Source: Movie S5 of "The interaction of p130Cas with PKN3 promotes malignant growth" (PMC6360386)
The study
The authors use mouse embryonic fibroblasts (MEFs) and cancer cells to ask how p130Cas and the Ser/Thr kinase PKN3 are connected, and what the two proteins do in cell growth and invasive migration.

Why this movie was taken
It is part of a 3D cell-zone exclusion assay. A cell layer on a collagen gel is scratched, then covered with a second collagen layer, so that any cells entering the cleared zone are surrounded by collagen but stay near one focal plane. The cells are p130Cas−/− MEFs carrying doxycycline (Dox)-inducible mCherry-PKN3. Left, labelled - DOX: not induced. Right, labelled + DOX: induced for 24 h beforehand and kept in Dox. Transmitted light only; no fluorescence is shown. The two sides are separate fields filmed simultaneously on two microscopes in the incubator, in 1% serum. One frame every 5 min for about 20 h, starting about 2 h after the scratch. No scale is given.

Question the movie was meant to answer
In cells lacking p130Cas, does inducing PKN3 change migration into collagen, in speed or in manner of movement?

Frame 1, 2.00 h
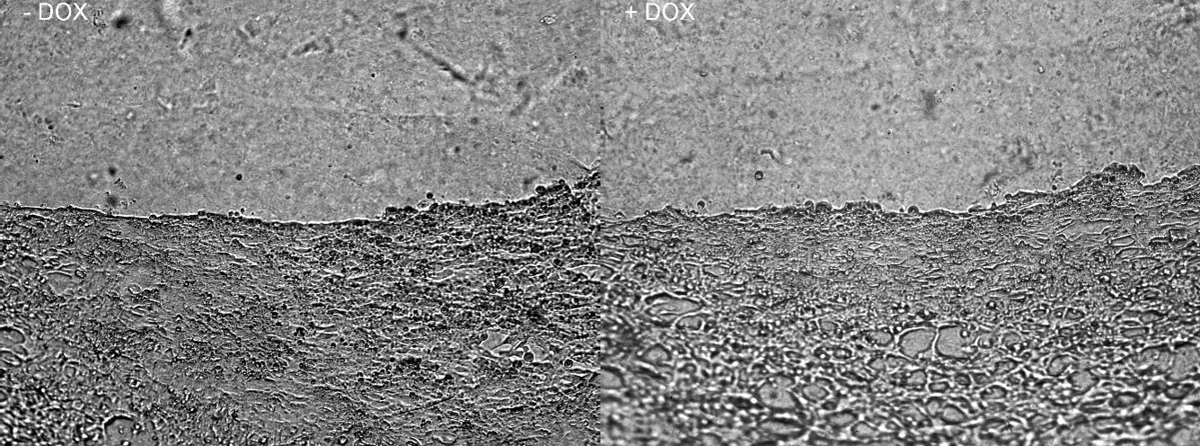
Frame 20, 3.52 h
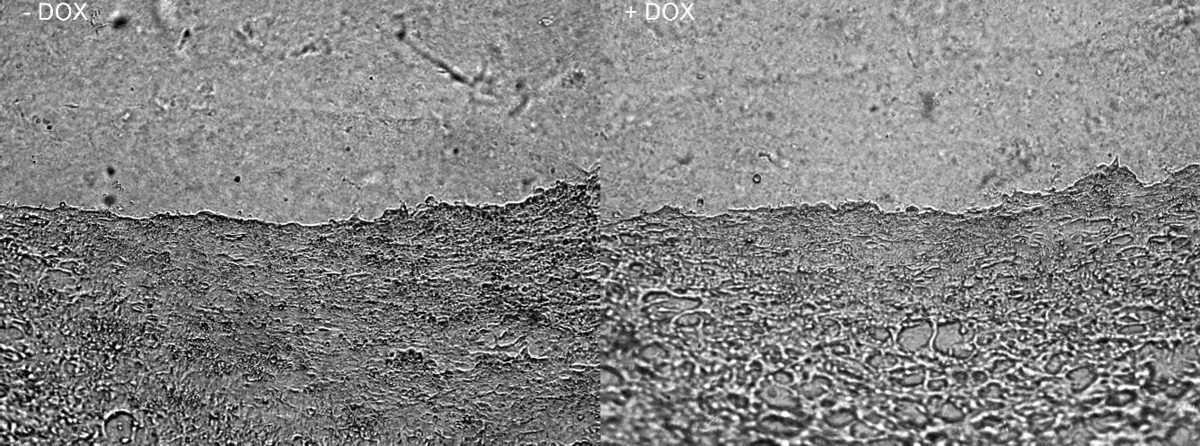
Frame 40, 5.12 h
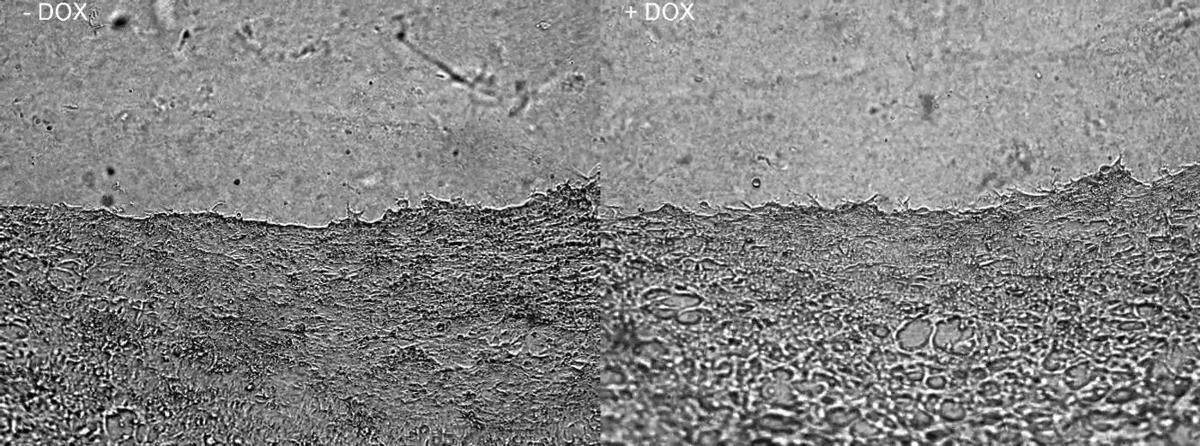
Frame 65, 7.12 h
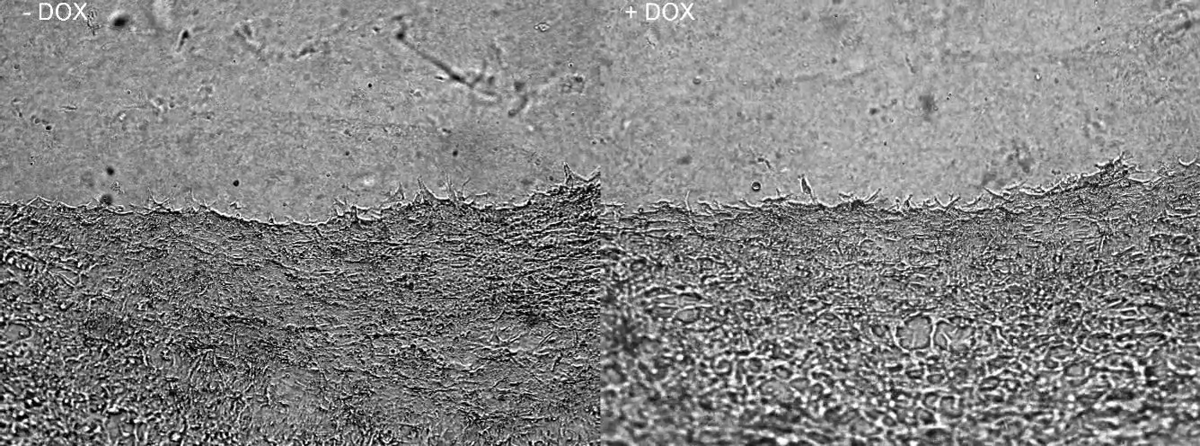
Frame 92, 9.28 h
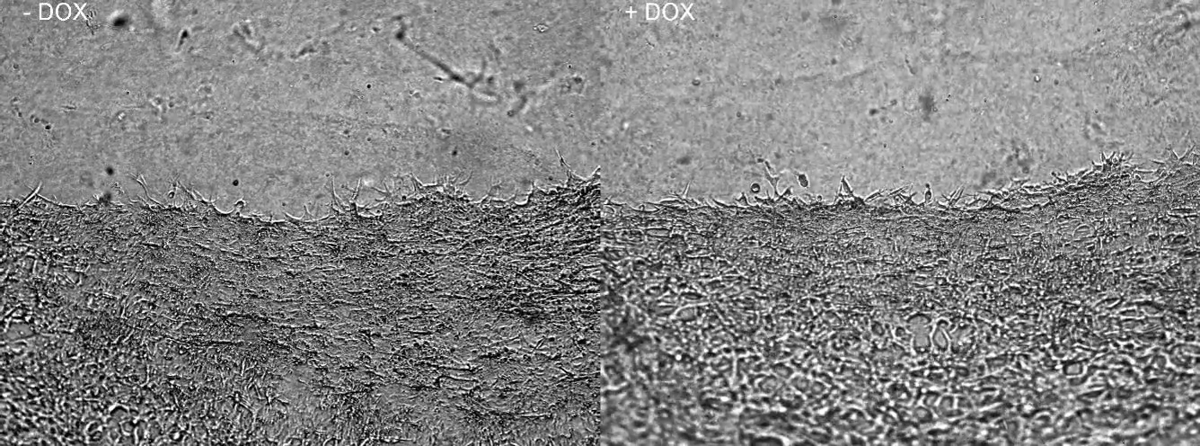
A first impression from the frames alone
The collagen ahead of the induced sheet seems to be drawn toward the sheet, fast at first and then levelling off. Seen: the round body sends out no protrusion, yet it moves steadily toward the margin from 2 h to about 11 h. The gap to the sheet roughly halves, and most of the closing comes from the body, not the sheet edge. Most of the displacement occurs before about 8 h and little after about 10 h. A dark mark farther out in the collagen shifts the same way early on. A distant blurred blob stays put and the sheet edge moves slightly the opposite way, so simple stage drift does not explain it. Established: fibroblasts contract collagen gels. Inference: the sheet or its first protrusions may reel in matrix. Escaped cells that look stalled could then be travelling through a gel that is carried backward, so reach measured in the lab frame would understate migration. The dark particles near the uninduced margin show no similar shift, so this might differ between fields, though their depth is unknown. Settling of the fresh top collagen layer is the main alternative.

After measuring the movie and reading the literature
Collagen and cell sheet converge, Dox or not
In the first hours after wounding, the fibroblast layer and the collagen in front of it slowly approach each other in all four filmed fields, with or without the induced kinase; cell contraction is the likeliest but untested cause, and the movement has mostly stopped before most cells leave the layer.

What cannot be tested comes first. These movies contain no cell-free gel, no myosin block and no mark fixed to the dish, so the cause of the movement is inferred.

The round body ahead of the induced sheet does move toward the margin, 11 px by frame 61 and 12 px by frame 91, then stops, without visible protrusions. But it is not a special event. The blob taken as fixed moves 7 px itself. The induced gel moves together, as much far from the cells as nearer. The uninduced gel also moves, unevenly: almost nothing at its left, 6-7 px at its right, with single particles reaching 12 px. Dox is not required.

The image frame drifts somewhat, so I compared gel with sheet inside each field. They converge in 24 of 24 columns across all four fields of Movies S5 and S4, by 2-14 px from frame 11 to frame 121. The method recovers imposed shifts well. In S5 gel and sheet mostly move in opposite directions. In S4 most of the closing is the sheet moving forward, which ordinary migration would also give.

Contraction of soft collagen by the cells is the likeliest cause, at about even odds. Several measurements count against certainty. The induced gel shows no decay with distance from the cells. Gel sharpness falls during the same hours in all four fields, so settling or relaxation of the new collagen layer may contribute or dominate. Pulling by the first protrusions fits poorly: they are few and short at frame 30, when the gel is already moving everywhere. The round body's extra 4-5 px could be local pull or depth.

For cell tracking, the effect is small. On a scale inferred from Fig 6C, the induced gel moves about 14 um over ten hours, roughly 0.02-0.03 um/min, while the PKN3 velocity effect in p130Cas-expressing cells is about 0.1 um/min. After frame 121 it moves 1.2 px or less in S5, so cells that look stalled later are not being carried backward.

The source figures of this assay (6, 8, S4, S5) and the passages read show no matrix movement. The kind of movement is known: beads in collagen over an epithelial sheet moved about 10.5 um in 12 h (PMC4149355); fibroblast fields saturate at 6 h, and cell tracks have been corrected for dragging (PMC6478854); contraction is a named limitation of invasion assays (PMC3859626). This is a useful caution. Any difference by PKN3 or p130Cas rests on single fields.

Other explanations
1. Settling, swelling or relaxation of the fresh collagen (about 0.3 as main cause). For: fastest early, decays, in all wells, depth-dependent, no decay with distance, gel sharpness changes at the same time in 4 of 4 fields. Against: it does not by itself move the sheet toward the gel.
2. Ordinary forward migration of the sheet plus a little gel relaxation or drift (about 0.15). For: in S4 the gel moves only -1.3 to +2.2 px while the sheet moves 3-8 px; edges advance 11-17 px. Against: S5 gel movement up to 6 px.
3. Stage drift alone (under 0.03). Against: opposite gel and sheet motion and different motion within one field. Drift does set part of the absolute values.
4. Focus change or magnification (under 0.05 alone). For: sharpness falls. Against: flat dy with distance in the induced gel; gel dx there spreads rather than shrinks.
5. Round body a motile cell (under 0.1 as the main motion): surrounding gel moves with it.
6. A PKN3 effect: cannot tell. +Dox converges more in 2 of 2 pairs, but each is one field and columns within a field vary up to threefold.

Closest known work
Nearest: PMC4149355 (opened): MDCK sheet on collagen, overlaid with a second collagen gel; beads moved about 10.5 um along the direction of cell migration over 12 h, attributed to cell force and MRLC activity. Same: sandwich geometry, sheet edge, similar size and time. Differs: the epithelium folds inward, beads used, no outward invasion. Left as new: only that a similar movement accompanies the fibroblast scratch version and crosses Dox and p130Cas conditions.
PMC6478854 (opened): fibroblast deformation fields over 1 mm, saturating at 6 h; macrophage tracks corrected for passive bead dragging. Differs: isolated myofibroblasts on the gel.
PMC3859626 (opened): gel contraction is named as a limitation of collagen invasion assays and is blocked with dialdehyde dextran. Differs: cancer-cell hemispheres.
PMC10753497 (opening only): collagen interface assay, related geometry. Van Troys 2018, the assay source, was not found.

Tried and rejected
Blob as a fixed reference: rejected, it moves 7 px. Induced-only effect: rejected, uninduced gel and both S4 fields converge. Rigid drift or rotation: rejected by opposing gel and sheet and by dx/dy patterns. First protrusions as main pullers: not supported on timing and flat distance profile. Late stalled cells carried backward: rejected, gel moves 0.5-1.2 px after frame 121. Not used: correlation of gel rates between microscopes (0.93 smoothed), since any two decaying curves correlate. A claim that the sheet compresses toward its margin was dropped: interior texture moves more than margin texture, but the visible edge advances as far or farther.

